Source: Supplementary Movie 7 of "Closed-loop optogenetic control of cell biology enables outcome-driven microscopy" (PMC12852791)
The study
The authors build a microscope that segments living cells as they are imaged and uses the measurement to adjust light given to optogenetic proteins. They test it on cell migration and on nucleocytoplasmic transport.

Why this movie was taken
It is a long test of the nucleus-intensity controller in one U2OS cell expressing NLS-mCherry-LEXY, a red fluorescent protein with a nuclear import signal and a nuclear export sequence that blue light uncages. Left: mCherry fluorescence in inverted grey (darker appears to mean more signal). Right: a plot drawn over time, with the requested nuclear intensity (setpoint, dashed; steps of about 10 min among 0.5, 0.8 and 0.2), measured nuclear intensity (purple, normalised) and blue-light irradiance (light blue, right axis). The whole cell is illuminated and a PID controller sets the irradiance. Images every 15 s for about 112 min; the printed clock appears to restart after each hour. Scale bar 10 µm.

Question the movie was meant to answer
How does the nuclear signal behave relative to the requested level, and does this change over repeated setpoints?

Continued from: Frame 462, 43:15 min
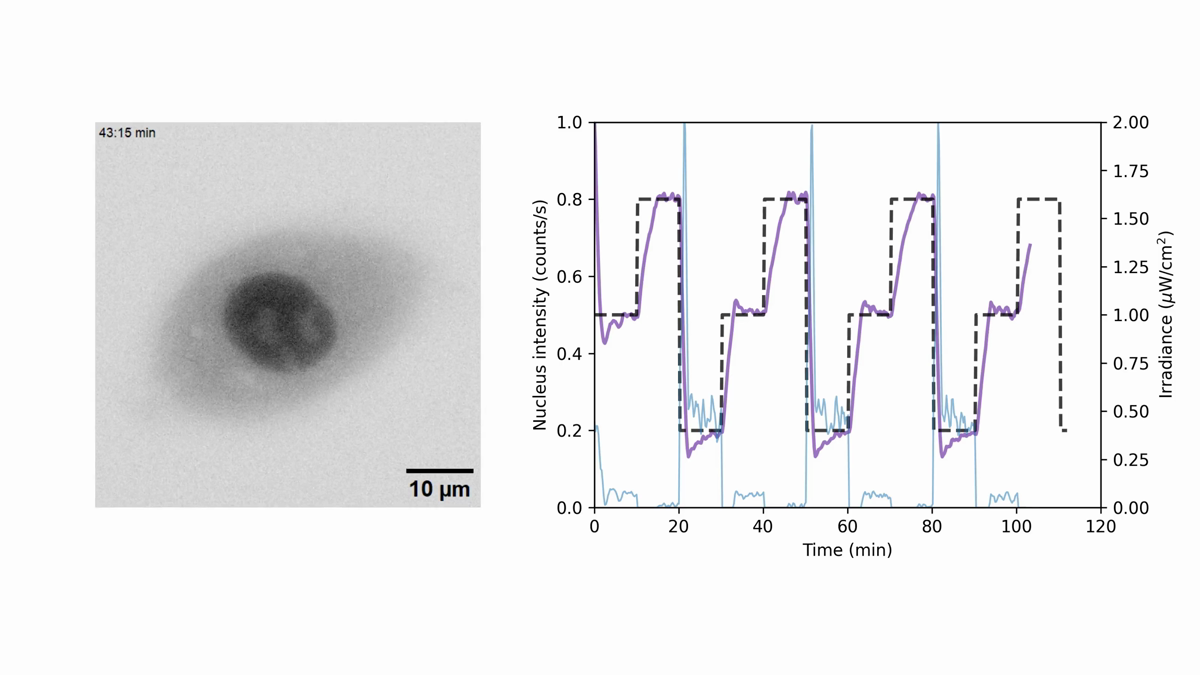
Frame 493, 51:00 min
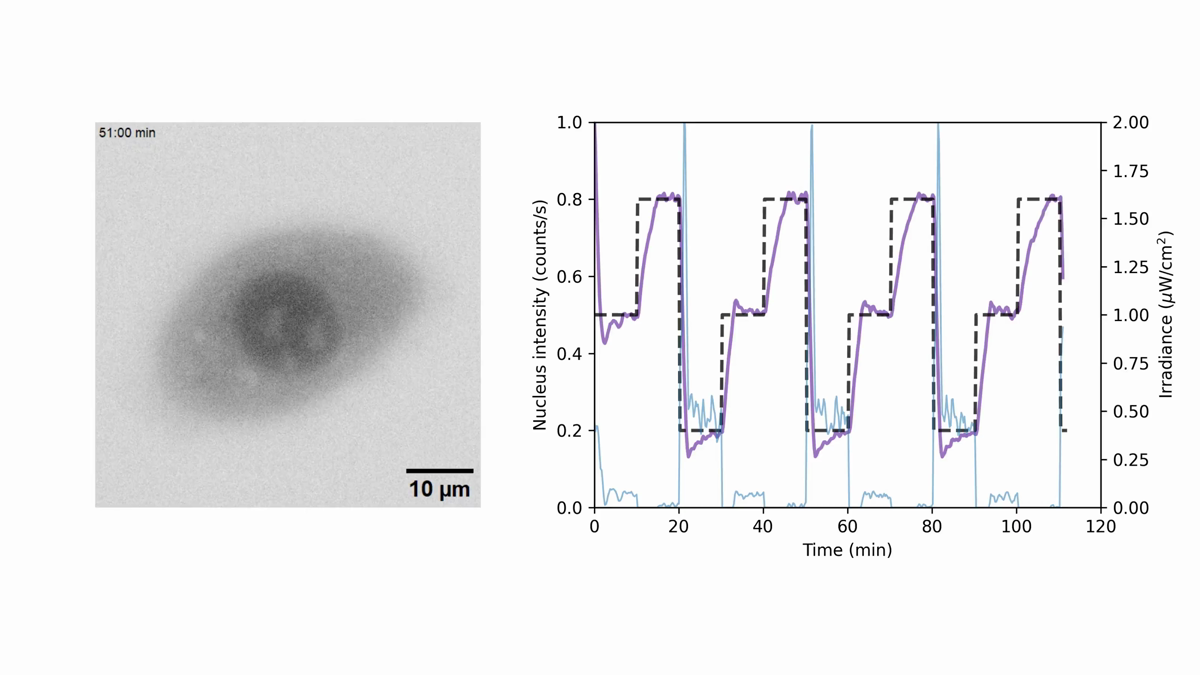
The cell refilled its nucleus to 0.8 for a fourth time, more slowly than before, and is now exporting its reporter again. In the dark, import raised nuclear mCherry from 0.68 to about 0.71 at 104:30, 0.75 at 105:45 and 0.8 near 107:45, while the nucleus sharpened around its presumed nucleoli. It then held about 0.80 to 0.81 with only very dim pulses of light, so import could still just overshoot.

The climb has thus lengthened from 5, 5.5 and 6 min to nearly 8. Its early pace is kept and only the approach slows, as if the cell were nearing a lower dark ceiling rather than importing at a lower rate. At this same nuclear level the cytoplasm is about 14% fainter than at the first hold, and the cell's total signal is down about 6% since the start. A fluorescent pool shrinking by bleaching explains this most simply: weaker import would leave more reporter in the cytoplasm, not less. Dimming the light further cannot help.

At 110 min the request fell to 0.2 and light returned, with about 0.9 µW/cm² now plotted. By 111 min the trace has fallen to about 0.59 and the cytoplasm has filled, matching the same point in cycle three. Export therefore remains prompt; the decline shows in refilling. The 0.2 request is still unmet.

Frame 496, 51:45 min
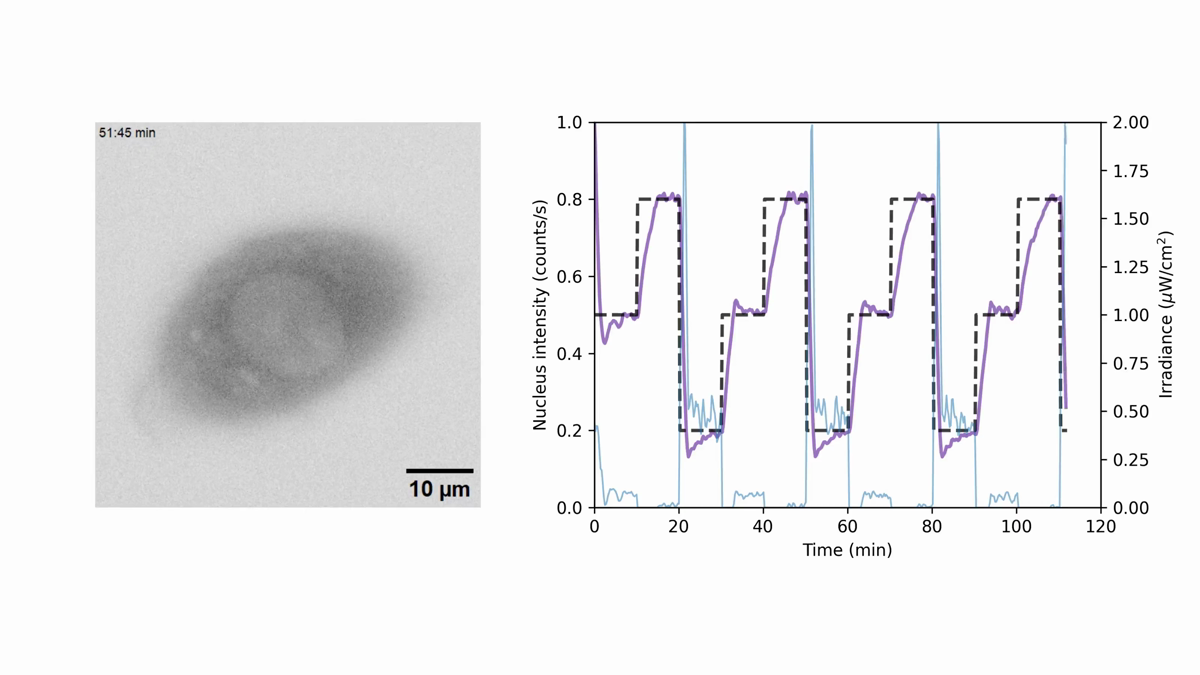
The cell has driven its fourth export past the balance point, so the reporter is again leaving the nucleus against its gradient. Nuclear mCherry falls on the trace from about 0.59 to 0.47, 0.36 and 0.26 in successive 15 s steps. In the images, one step ahead, the nucleus is still the fuller compartment near 0.37, nearly matches the cytoplasm near 0.27, and is a clear pale compartment now, near 0.2, with the cytoplasm filled around it.

The second cycle stood near 0.28 on the trace at this stage, so CRM1-driven export has kept its pace for almost two hours. Irradiance again reaches the top of the plotted range, although a larger dose there would be hidden.

The filled cytoplasm is about 10% fainter than at this stage of the first two cycles, although the nucleus is emptied almost as far. That fits the smaller fluorescent pool suggested by the slower refills. A shrinking pool would hinder 0.8 but not 0.2, which explains why only the upward response has clearly deteriorated. The trace has not yet reached 0.2, though the nucleus in the image is about there, and irradiance remains near 1.9 µW/cm², so another undershoot is likely.

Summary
The U2OS cell sets its nuclear NLS-mCherry-LEXY level by balancing two fluxes. From other work, importins carry the reporter in, while blue light uncages an export signal that CRM1 uses to carry it out (PMC4748110). Light strengthens export, but refilling must wait for LOV2 to revert and import to act.

The nucleus began about three times as bright as the cytoplasm. Light emptied it to about 0.43 by 2.5 min, and it then settled near 0.5. In the dark after 10 min, import refilled it to 0.8 by about 15 min while the cytoplasm paled. From 20 min, strong light drove it past 0.2 to about 0.13, leaving the nucleus paler than the cytoplasm, before it crept back to 0.2 by about 30 min. The cell repeated this cycle with exports from 50, 80 and 110 min. Export stayed prompt, but climbs to 0.8 lengthened from about 5 to nearly 8 min. The movie ends at 111:45 with the trace at 0.26, still falling.

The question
The nuclear signal follows the request but lags at each step. It settles close to 0.5 and 0.8. At 0.2 it first undershoots to about 0.13, then spends most of the step recovering. Downward steps take one to two minutes, while upward steps take several.

Over repeated setpoints the plateaus, undershoots and export pace hardly change. The rise to 0.8 slows to about 5, 5.5, 6 and 7.75 min, and that from 0.2 to 0.5 slightly, from about 3 to 3.5 min, although both levels are always reached. The movie answers the tracking question clearly for this one cell, and its images point to a smaller fluorescent pool as the reason refilling slows. The 111:45 plot shows all four climbs; 52:15 and 111:45 show the depleted nucleus. The fourth 0.2 request is unfinished. The trace runs one 15 s image behind the cell, and its zero is not an empty nucleus: at 0.13 about a third of the starting signal remains.

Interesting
First, refilling slows while export does not. Total cell signal falls about 6%, the cytoplasm left at 0.8 fades about 14%, and the light needed to hold 0.5 drops from about 0.065 to 0.05 µW/cm² in the last cycle. The climbs slow only near the top, as if toward a lower dark ceiling. Bleaching of the pool fits all of this; weaker import would leave more reporter in the cytoplasm. I am confident of the slowing and fairly confident of the smaller pool, but bleaching is not separated from degradation, shape or focus changes. Cells imaged equally without blue light, carrying a light-insensitive NLS reporter, would test it.

Second, the undershoot at 0.2 recovers over about 7 min under 0.4 to 0.6 µW/cm². Irradiance is still 1.5 µW/cm² or more as the trace reaches 0.2, and the fall ends as light drops to its holding dose, so late withdrawal is probably the main cause. LOV2, which reverts over about a minute in vitro (PMC3867380), could add to it, but refilling starts within about half a minute of light-off. Fixed light pulses without feedback, using LOV2 variants with faster reversion, would separate these.

Third, light demand rises steeply, from about 0.02 or less at 0.8 to 0.07 at 0.5 and about 0.5 at 0.2. Export may saturate, or out-of-focus cytoplasm may inflate the nuclear reading. I am moderately sure of the trend. Open-loop dose curves with confocal imaging, plus CRM1 inhibition, would help.

